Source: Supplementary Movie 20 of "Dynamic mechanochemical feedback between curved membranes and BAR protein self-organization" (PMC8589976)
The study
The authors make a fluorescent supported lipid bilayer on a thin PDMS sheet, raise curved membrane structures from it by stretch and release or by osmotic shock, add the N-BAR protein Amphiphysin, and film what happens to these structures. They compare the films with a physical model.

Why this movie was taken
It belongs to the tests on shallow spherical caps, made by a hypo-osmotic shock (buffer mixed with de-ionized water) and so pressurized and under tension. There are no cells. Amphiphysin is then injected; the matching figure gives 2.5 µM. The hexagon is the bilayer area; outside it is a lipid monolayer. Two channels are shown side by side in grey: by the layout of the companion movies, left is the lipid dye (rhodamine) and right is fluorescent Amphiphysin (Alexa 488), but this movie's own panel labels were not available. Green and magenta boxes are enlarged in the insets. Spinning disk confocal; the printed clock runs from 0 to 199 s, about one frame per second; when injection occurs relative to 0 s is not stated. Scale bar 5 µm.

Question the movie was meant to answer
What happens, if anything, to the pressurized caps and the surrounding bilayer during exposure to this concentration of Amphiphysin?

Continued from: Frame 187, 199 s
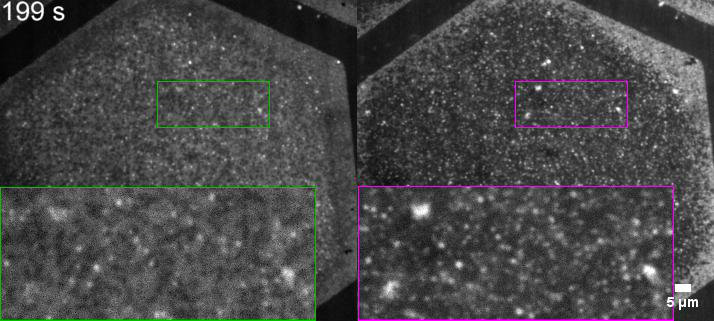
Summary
In this cell-free system, osmotically trapped water pressurizes shallow bilayer caps, whose tension should oppose bending by Amphiphysin. Before the injection marked at about 42–47 s, the caps are stable closed rings that probably carry some protein already. Injected protein reaches the field at 57–59 s, mainly as a haze that brightens bilayer and monolayer border almost equally, so new binding cannot be measured. The caps then fail individually, each within about a second: the lower-left ring of the enlarged area becomes a lopsided patch at 67 s, the upper-left one fills at 97 s, a cap near the far-left edge at 116 s, and the right-hand one snaps into a compact spot at 129 s. None reinflates by 199 s, and most bright anchored spots persist. Probably protein crowding or pressure loss lets the dome fold into compact, Amphiphysin-rich structures. A long tube, at least about 20 µm and carrying Amphiphysin with faint lipid, lies across the monolayer border, tethered at the bilayer's edge, from 60 s; it slackens and waves from about 75 s and is last clearly seen at 106 s. The dark patch and brighter corner band are already present at 0 s, and the patch is probably a shadow.

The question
The pressurized caps do change: they hold for about 10 to 70 s after the protein arrives, then turn abruptly and lastingly into compact protein-rich bodies, without resolved long tubes. The surrounding bilayer stays continuous and punctate, with no tube network, apart from the one long tube at its edge. The movie answers what happens partly. The shape change is clear in the Amphiphysin insets: three rings at 0 and 58 s, two at 76 s, none at 129 s, and the same compact bodies at 199 s. The cause is not shown. There is no protein-free injection control, protein was probably bound from the start, a second injection begins at about 120 s without detectable extra binding, and the final folded shapes are below resolution. In a companion film with injected Amphiphysin (Supplementary Movie 19; its concentration was not available), the enlarged caps still look like rings at 283 s, so exposure to the protein does not always collapse a cap within minutes.

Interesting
First, neighbouring caps of similar size collapse about 60 s apart, each within about a second. This could mean random nucleation of an ordered protein patch, or leakage at different times. The staggering is certain, the mechanism is not. Filming many caps with buffer alone, several protein doses and an impermeant dye in the trapped water would separate these.

Second, collapsed caps stay bright for Amphiphysin while their lipid signal weakens relative to the bilayer at the lower-left and upper-left sites, most at the lower-left, but hardly at the right-hand one. Membrane may drain into the surrounding bilayer, or the coat may exclude the lipid dye. I am moderately sure of the mismatch, and bleaching alone cannot explain it because it is relative to nearby membrane. A second lipid dye, photobleaching recovery and electron microscopy would test it.

Third, a long tube appears at the bilayer's edge just after the protein arrives, while none grows from the caps. Flow may have pulled it out or Amphiphysin may have extended slack membrane there; haze and focus could also have hidden it earlier. Its presence is certain, its origin is not. Injecting buffer at the same flow rate, with focus held, would tell.

